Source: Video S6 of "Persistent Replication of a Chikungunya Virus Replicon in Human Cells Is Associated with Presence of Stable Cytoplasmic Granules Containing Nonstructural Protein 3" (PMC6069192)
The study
The authors made human HuH-7 liver carcinoma cells carrying a noncytotoxic chikungunya virus replicon that encodes SNAP-tagged nonstructural protein 3 (nsP3) and ZsGreen, and use high-resolution and live microscopy to study nsP3 inside them.

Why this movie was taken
It complements other live recordings by using total internal reflection fluorescence (TIRF), which images only fluorescence close to the glass, in or near the plasma membrane. Cyan: SNAP-nsP3 labelled with the dye BG-647-SiR. Magenta: CellMask Orange, a plasma membrane stain, imaged at least 1 h after staining so that some dye could be internalised. Green: ZsGreen, a reporter of viral subgenomic RNA. The file opens with a three-colour overview (scale bar 10 µm) and ends with a zoomed region labelled ROI 2, showing cyan and magenta only (scale bar 1 µm); the layout in between is not known. The full recording lasted 2 min in 167 cycles (about 0.7 s each); the printed clock may restart between sections.

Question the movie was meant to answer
How does nsP3 signal near the plasma membrane behave over time, and how, if at all, does it relate to the CellMask signal?

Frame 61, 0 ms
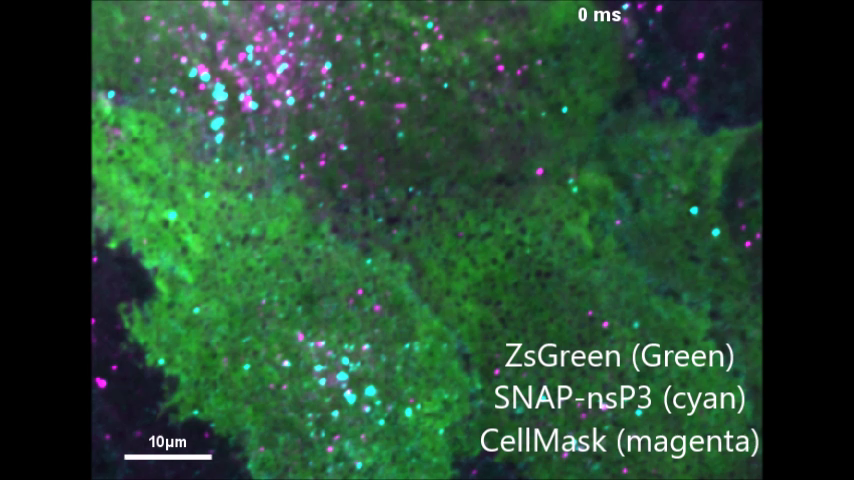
These liver carcinoma cells carry a self-amplifying chikungunya RNA whose replicase copies the genome and transcribes a subgenomic RNA, here encoding ZsGreen. In other work, alphavirus replicase assembles in membrane spherules, often at the plasma membrane and anchored by nsP1; in Semliki Forest virus these are later internalised [PMC8399458], whereas chikungunya complexes mostly stay at the plasma membrane [PMC7226951]. nsP3 also forms cytoplasmic granules with G3BP [PMC5515888]. TIRF asks which nsP3 lies within roughly a hundred or so nanometres of the basal surface, whether it moves, and whether it travels with membrane that has taken up CellMask.

Several adjoining cells express the replicon, since ZsGreen fills their basal cytoplasm; the small dark holes in it are probably organelles or vesicles excluding the protein. ZsGreen-poor areas at the edges still hold CellMask spots, so probably contain cells with little reporter. nsP3 is concentrated in discrete puncta, from barely resolved to about 1 µm, clustered in at least two cells, with part of a third hidden by the caption. CellMask is also largely punctate, consistent with endocytosed dye. Most nsP3 and CellMask spots are separate, even when intermingled; a few touch or overlap. One frame cannot distinguish attachment from chance proximity, so shared movement will be the test.

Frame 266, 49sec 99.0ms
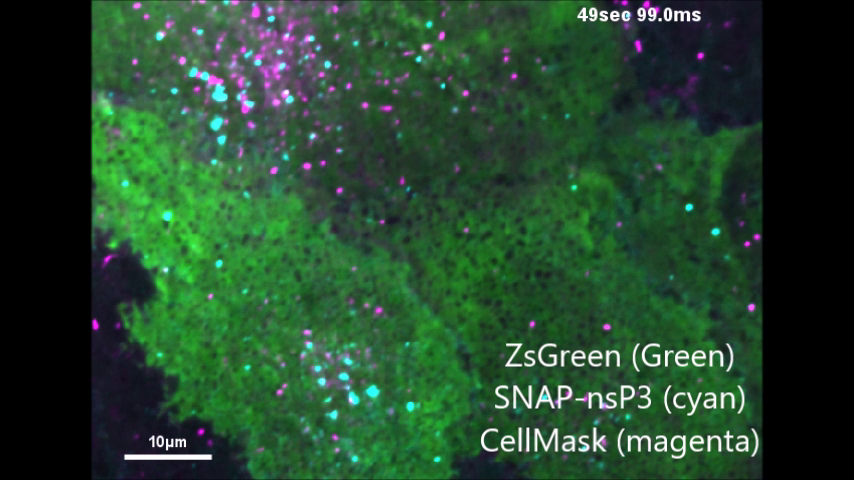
Two populations of nsP3 structures now separate by behaviour. The larger puncta stay local for 49 s: the chain in the upper cell holds within about 0.3 µm, and of the isolated pair in the right-hand cell one member creeps about 0.7 µm while the other hardly shifts. They are probably tethered or hemmed in near the basal cortex, though dense granules too large to diffuse far would look similar. Several smaller puncta instead appear, vanish or change position, as entering or leaving the thin TIRF layer, assembly or disassembly could all produce.

One small structure between the left-hand and lower nsP3 groups carries both nsP3 and CellMask and moves. It dwells until about 30 s, travels about 3 µm, pauses, then by 40 s returns past its starting place. Both signals share the reversal, so this is probably nsP3 on, or attached to, an internalised vesicle pulled by motors.

CellMask-positive structures redistribute more generally, as expected of trafficking endosomes. One bright spot in the upper cell stays for about 16 s, then leaves, while neighbouring nsP3 puncta stay. Most nsP3 is therefore not carried along with this membrane. A few touching pairs in the upper cluster persist, but since both partners barely move, this does not prove attachment. ZsGreen is essentially unchanged.

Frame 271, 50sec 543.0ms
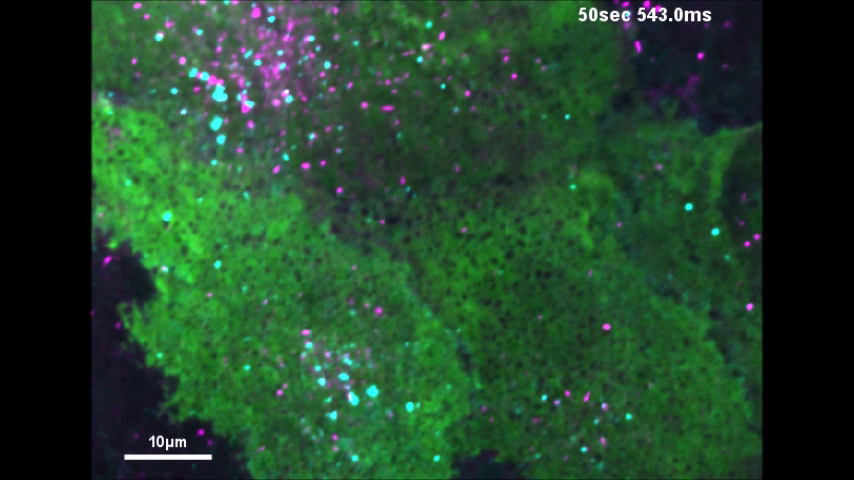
The CellMask-labelled compartment is mobile on a scale of seconds, while most nsP3 does not move over this second and a half. In the lower right-hand cell, one bright CellMask spot shifts by about 1 µm and fades almost to nothing within 1.5 s, probably an endosome moving up out of the TIRF layer, perhaps pulled by a motor. A similar spot nearby stays put, so only some of these endosomes are in transit at a given moment. Over the same interval the large nsP3 puncta keep their positions, and most small ones shift little, which fits the tethered or confined behaviour inferred earlier.

A third, smaller group of nsP3 puncta, partly hidden beneath the caption until now, is clear in that cell. Here nsP3 and CellMask spots again intermingle: most are separate, but one or two carry both signals. These could be nsP3 on internalised membrane, or two structures closer than the resolution; following them as they move would tell.

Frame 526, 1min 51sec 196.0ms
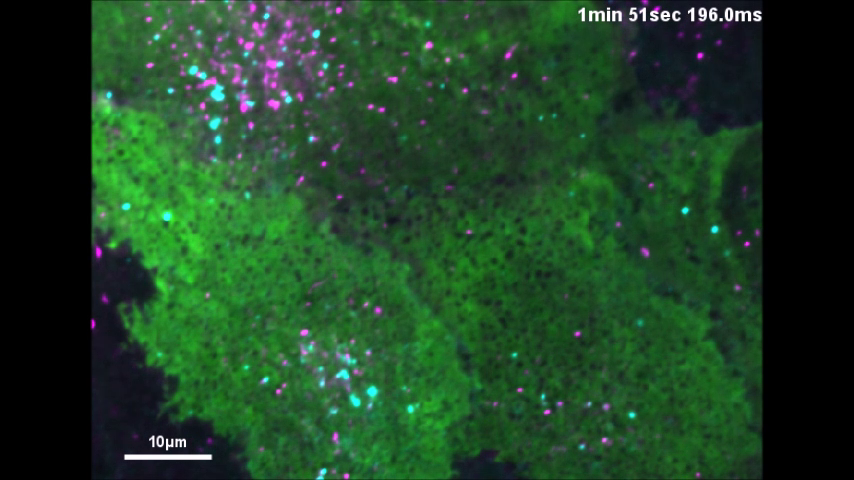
The cells keep most large nsP3 puncta in place for another minute while the membrane around them is reshuffled. The chain in the upper cell still holds within about 0.3 µm and the right-hand pair creeps by only a few tenths of a micrometre more, whereas many CellMask spots relocate or disappear.

A few small nsP3 structures do move, with and without CellMask. Beside the lower cluster, one carrying both signals appears by about 1 min 23 s and travels nearly 4 µm over the next 27 s, slowly and almost straight, then stops. Shared travel supports physical linkage, and the path fits intermittent motor transport. In the left-hand cell, a bright nsP3 punctum without obvious CellMask runs roughly 2 µm between about 1 min 31 s and 1 min 37 s, then stops, so visible dye-laden membrane is not needed for movement; cytoskeletal transport or release from a tether are both possible.

Several small puncta in the left-hand cell and the lower cluster are lost. Visible nsP3 spots decline steadily while CellMask spots keep their number, so bleaching of the nsP3 dye probably contributes alongside departure from the TIRF layer.

Contacts also differ: in the upper cell, one overlap loosens by about 1 min 31 s while its nsP3 stays, suggesting chance or transient contact. Another double-positive spot persists, but its near-immobility leaves its attachment unproven.

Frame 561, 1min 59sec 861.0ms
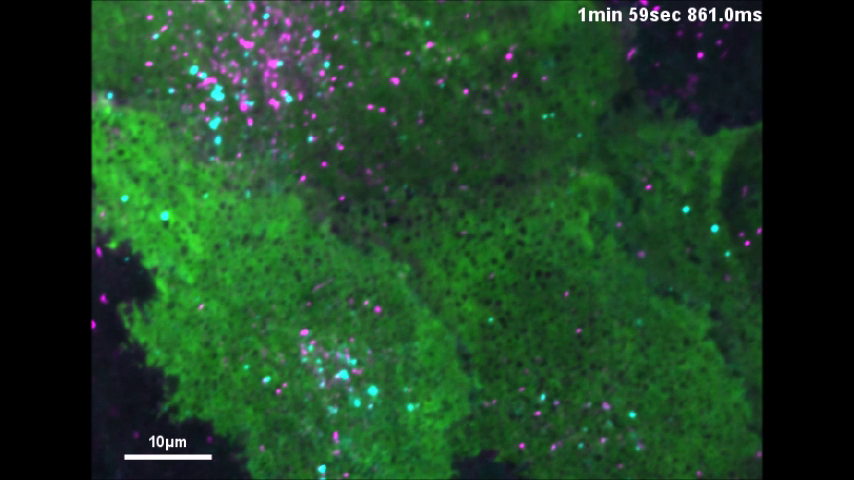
The cells keep both nsP3 behaviours to the end of the two-minute overview: lasting confinement for the large puncta and movement for some small ones. The upper chain and the right-hand pair hold their places in this interval, but in the left-hand cell the smaller of two isolated puncta moves about 1 µm, mostly by 1 min 56 s, while its larger neighbour hardly shifts. Local release or a short transport run would explain this better than drift of the whole cell.

In the lower right-hand cell, a small punctum leaves its site and one appears about 5 µm away. If these are the same structure, it covers most of that distance in the last few seconds, at roughly 1 µm/s, a speed typical of microtubule motors; separate departure and arrival in the TIRF layer remains possible. Neither mover carries obvious CellMask.

In the upper cell, a dim structure carrying both signals does move. It travels about 4 µm by 1 min 57 s and halts beside a CellMask endosome, so nsP3 and dye-labelled membrane here behave as one unit. Other CellMask endosomes keep relocating and fading around stationary nsP3, and the persistent double-positive spot still barely moves, so shared travel applies to a minority.

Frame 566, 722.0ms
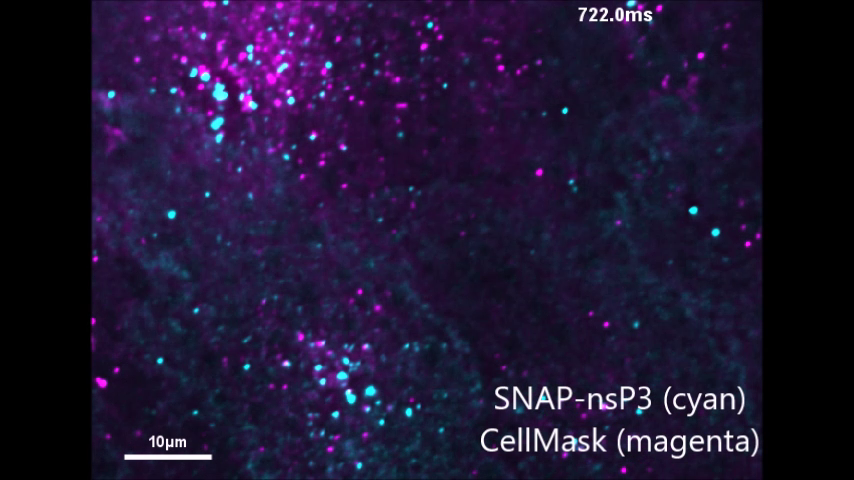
The cells have not lost ZsGreen. The clock has restarted and the reporter is simply no longer displayed, so this is probably the start of the same recording, not a later state. Differences from the last frame therefore run backwards in time: the larger nsP3 puncta in the upper chain already occupy nearly their final sites, while the smaller punctum that later travels through the left-hand cell is not yet evident.

Without the reporter's glow, nsP3 proves more widespread than the first note implied: many faint small puncta, plus a patchy haze that may be dispersed nsP3, out-of-focus granules or leftover dye. CellMask also has a dim diffuse component, consistent with dye still in the plasma membrane.

In the upper cell several nsP3 puncta abut or overlap CellMask spots, including the persistent double-positive one, already at its later site. Across the field nearly a fifth of nsP3 puncta lie within about half a micrometre of a CellMask spot, roughly three times what chance placement would give. Contact is thus a real association for some, although most nsP3 remains separate, and proximity alone does not show which contacts are attachments.

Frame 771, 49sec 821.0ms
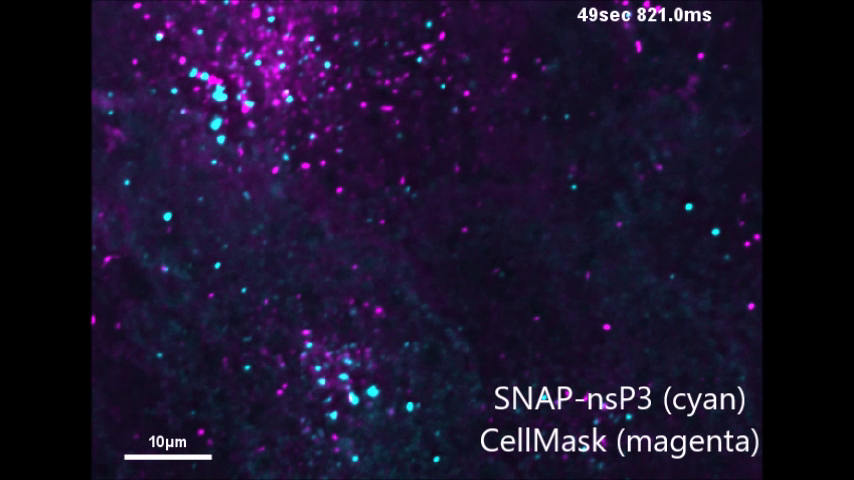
The cells carry one nsP3 structure together with CellMask-positive membrane while most nsP3 stays put. Between the left-hand and lower nsP3 groups, a small double-positive structure dwells until about 30 s, runs about 3 µm, pauses for 2-3 s, and by 40 s returns beyond its starting place. Shared travel through a reversal makes chance overlap very unlikely and favours motor transport of nsP3 on, or attached to, an endosome. The CellMask spot that leaves the upper cell after about 16 s does so again here, confirming that this is the same recording replayed.

The large nsP3 puncta remain confined, shifting from about 0.2 to 0.7 µm. Immobility does not by itself link nsP3 to membrane, since several nsP3-free CellMask spots in the upper cell also hold position. Beside one upper-cell punctum, the CellMask partner changes sides while nsP3 stays, and CellMask brightens next to the chain without displacing it, suggesting endosomes brushing past anchored nsP3. Two double-positive spots nearby last all 50 s, so stable attachment remains possible there.

One small punctum in the left-hand cell shifts about 0.6 µm by 25 s, then dims from about 40 s without leaving. Fainter nsP3 puncta become fewer while CellMask spots do not, which fits dye bleaching better than a focus change.

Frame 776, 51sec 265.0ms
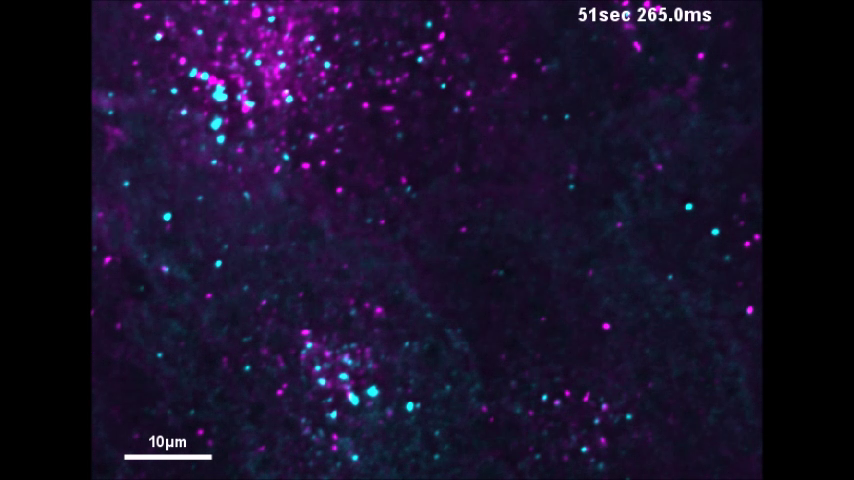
The cells continue to move CellMask-labelled endosomes while most nsP3 stays local. In the lower right-hand cell, a weak CellMask spot advances in two similar steps, about 0.7 µm in 1.4 s, and fades, while its bright CellMask neighbour and the isolated nsP3 pair hold still. It is probably the endosome seen fading here in the overview. The steady direction, at roughly 0.5 µm/s, favours motor transport combined with slow withdrawal from the TIRF layer. Near the right edge, another CellMask spot shifts about half a micrometre and elongates in the last 0.7 s, perhaps starting a run.

The lower right-hand nsP3 group, uncovered as the caption goes, shows at least two spots with both signals more clearly than under ZsGreen. Neither moves in the 0.7 s they are visible, so shared transport remains untested for this group. One small nsP3 punctum in the lower cell dims in place, while another near the right-hand pair dims and returns; shifts in height or focus are likelier than rapid disassembly.

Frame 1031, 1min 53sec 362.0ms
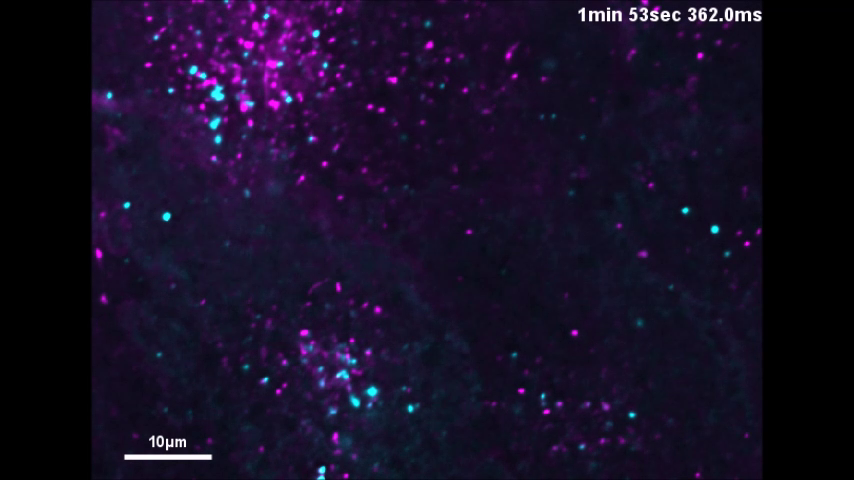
The cells move two nsP3-CellMask structures as units. Beside the lower cluster, one appears by about 1 min 23 s and travels nearly 4 µm along an almost straight line by 1 min 50 s, with both signals present throughout. In the left-hand cell, another dwells until about 55 s, then moves about 3 µm by 1 min 1 s with its CellMask alongside. Such shared travel supports nsP3 on, or attached to, endosomes.

Other nsP3 moves in fits and starts without obvious CellMask. In the left-hand cell, the smaller isolated punctum creeps about 2 µm by 1 min 20 s, runs roughly 2 µm between about 1 min 31 s and 1 min 37 s, then stops. The larger neighbour stays within about 1 µm, so this is probably intermittent transport or release and recapture.

A faint nsP3 punctum beside the right-hand pair brightens in place around 1 min 22 s and then dims, probably through a change in height.

CellMask membrane reorganizes around the fixed upper chain. At its lower end, a small nsP3 punctum gains CellMask signal without moving, so membrane probably came to it. Near the lower cluster, dye also marks a thin curved structure, probably an endosomal tubule, without visible nsP3.

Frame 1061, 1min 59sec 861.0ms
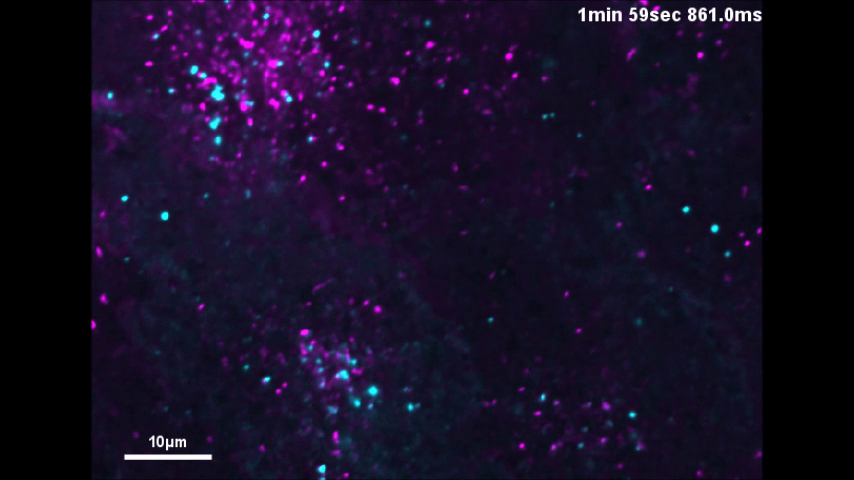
The cells do transport at least one small nsP3 structure over several micrometres. In the lower right-hand cell, intermediate positions link the departing and arriving puncta left open in the overview, so the alternative of separate structures is now unlikely. The punctum creeps about 1 µm until 1 min 57 s, then runs roughly 3.5 µm at a little over 1 µm/s in the same direction. That switch favours motor transport, probably along microtubules, over diffusion. No CellMask visibly accompanies it, though unlabelled membrane cannot be excluded.

In the upper cell, by contrast, a dim double-positive structure completes a run of about 4 µm with both signals together, halting by 1 min 57 s beside a CellMask endosome. The one beside the lower cluster, which had moved earlier, now rests with its CellMask still attached or adjacent. Linked and apparently membrane-free nsP3 therefore move in the same few seconds.

In the left-hand cell, the smaller isolated punctum repeats its shift of nearly 1 µm, mainly by 1 min 56 s, while its larger neighbour hardly moves. The small punctum at the lower end of the upper chain loses most of its CellMask but keeps its nsP3, so that contact was transient. Near the lower cluster, a bright CellMask endosome moves about 2 µm, pauses and disappears without visible nsP3.

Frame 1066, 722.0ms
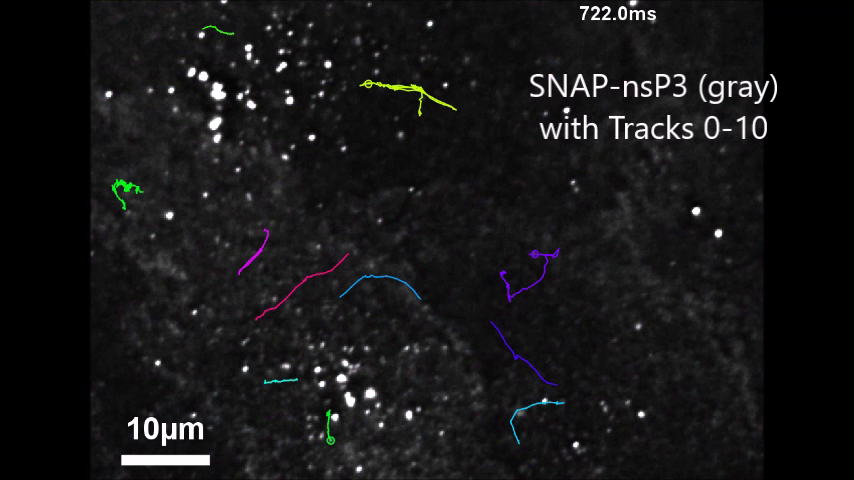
The cells transport more nsP3 than the overview suggested. The clock has restarted with nsP3 alone, and full paths are drawn for eleven selected structures. Several smooth, gently curved paths span roughly 10 µm, farther and straighter than diffusion should allow. One path in the upper cell retraces the same line and has a side branch, suggesting bidirectional motor transport with switching, probably on microtubules. The looping path in the left-hand cell covers only about 4 µm, closer to stop-and-go or confined motion.

The lower right-hand mover's path ends where it lay at two minutes and kinks about 5 µm before that, matching its earlier creep and run. Three other paths coincide with the double-positive movers of the two-colour replay: the short oblique one between the left-hand and lower groups, the straight one beside the lower cluster, and the upper-cell side branch. At least some tracked nsP3 therefore carries internalised membrane, though this view alone cannot show it.

Only three tracks carry a position ring now, so most movers probably enter the TIRF layer later. The large puncta are untracked. Compared with this start, one member of the right-hand pair ends about 0.9 µm away and the other about 0.5 µm, with no drift of the cells, so even confined puncta creep a little.

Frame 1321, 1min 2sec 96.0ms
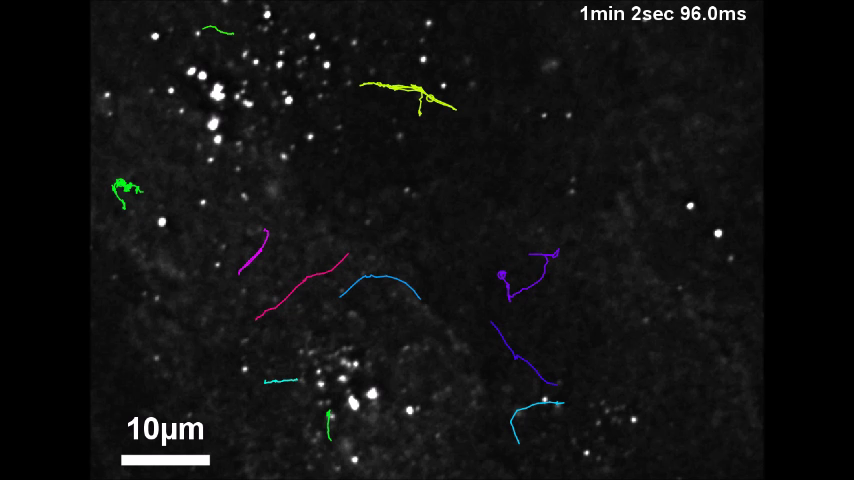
The cells move small nsP3 structures by alternating long dwells with fast runs in both directions. In the upper cell, one tracked punctum lingers and creeps for about 30 s, covers roughly 8 µm by 41 s (about 1 µm/s), waits about 17 s, then heads back along its outward line. This timed reversal supports bidirectional transport, probably by opposing motors on a microtubule. Between the upper and lower right-hand cells, another advances about 2 µm, turns, runs about 7 µm along a curve between 7 and 19 s, then only creeps. A third near the left-hand cell is tracked only from about 22 to 47 s and reverses midway. This is the structure that carried CellMask in the two-colour replay, so its reversal is that of nsP3 and membrane together; the upper-cell punctum also shows weak CellMask there while it waits.

The upper chain stays put, so confinement and transport coexist in one cell. Within the right-hand pair, only one punctum shifts, by about 0.7 µm, which argues against drift. The diffuse haze dims gradually, probably through bleaching, since CellMask spots keep their number and nsP3 puncta stay sharp. The third mover thus shows that tracked nsP3 can be linked to dye-labelled membrane.

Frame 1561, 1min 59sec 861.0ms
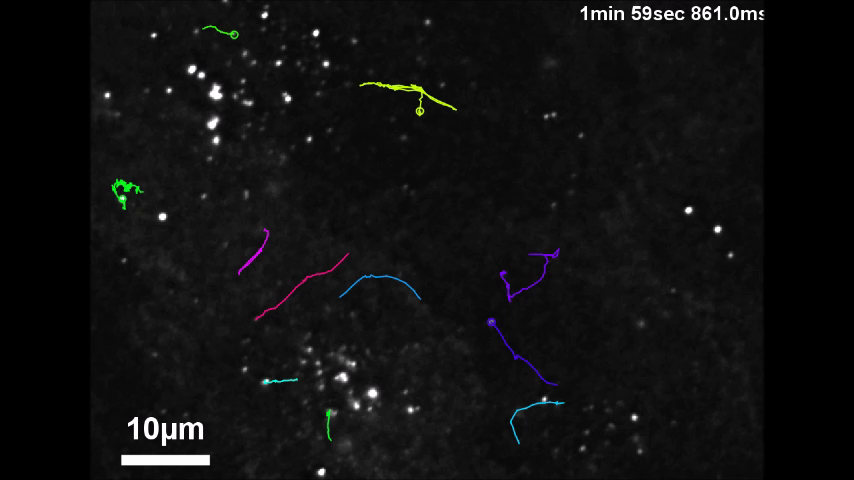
The cells transport small nsP3 structures repeatedly, and more of them enter view in this second minute. The longest mover, between the left-hand and lower cells, covers about 12 µm in 21 s (roughly 0.6 µm/s) with a stop of about 5 s halfway, slows, and is lost by two minutes. A neighbour's similarly long curved path is occupied only from about 1 min 16 s to 1 min 27 s, a brief crossing of the TIRF layer. The lower right-hand mover reaches its kink by 1 min 31 s, dwells about 20 s, then runs again in the same direction; its earlier creep and run were therefore only the end of a longer journey.

In the upper cell, the tracked punctum goes back, waits about 20 s, heads out again, and finally turns down the side branch, probably switching to a crossing microtubule. The left-hand punctum's late shift of nearly 1 µm partly retraces its run, again suggesting bidirectional motors.

The upper chain stays confined. Set beside the two-colour replay of the same moments, cargo differs between movers: the short track beside the lower cluster and the final upper-cell branch carry CellMask, while the lower right-hand and left-hand movers have little or none.

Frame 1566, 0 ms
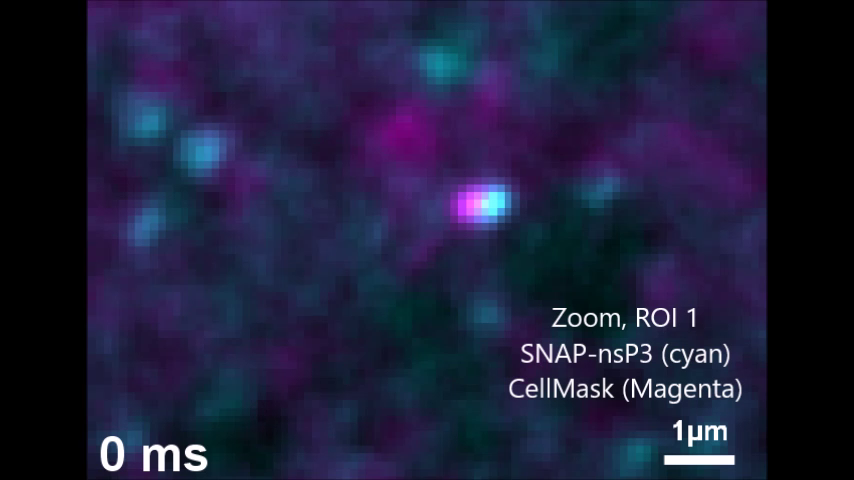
These cells bring one nsP3 structure and one CellMask-positive structure into very close contact here, and this is the pair already seen travelling between the left-hand and lower nsP3 groups. The clock has restarted in a magnified region (ROI 1), which matches the two-colour recording from about 27 s, so the change from the last frame is one of view and time, not of the cell.

The bright nsP3 punctum and CellMask spot overlap, but their centres sit roughly 0.3 µm apart. That would fit nsP3 on one side of an endosome, or two structures docked or merely adjacent. If the two channels were recorded in sequence, a single moving vesicle carrying both could show the same offset.

Other nsP3 puncta nearby have no distinct CellMask partner, and a broader CellMask patch about 1 µm away lacks clear nsP3, so pairing remains the exception. At this scale, movement can test how closely the two signals stay together.

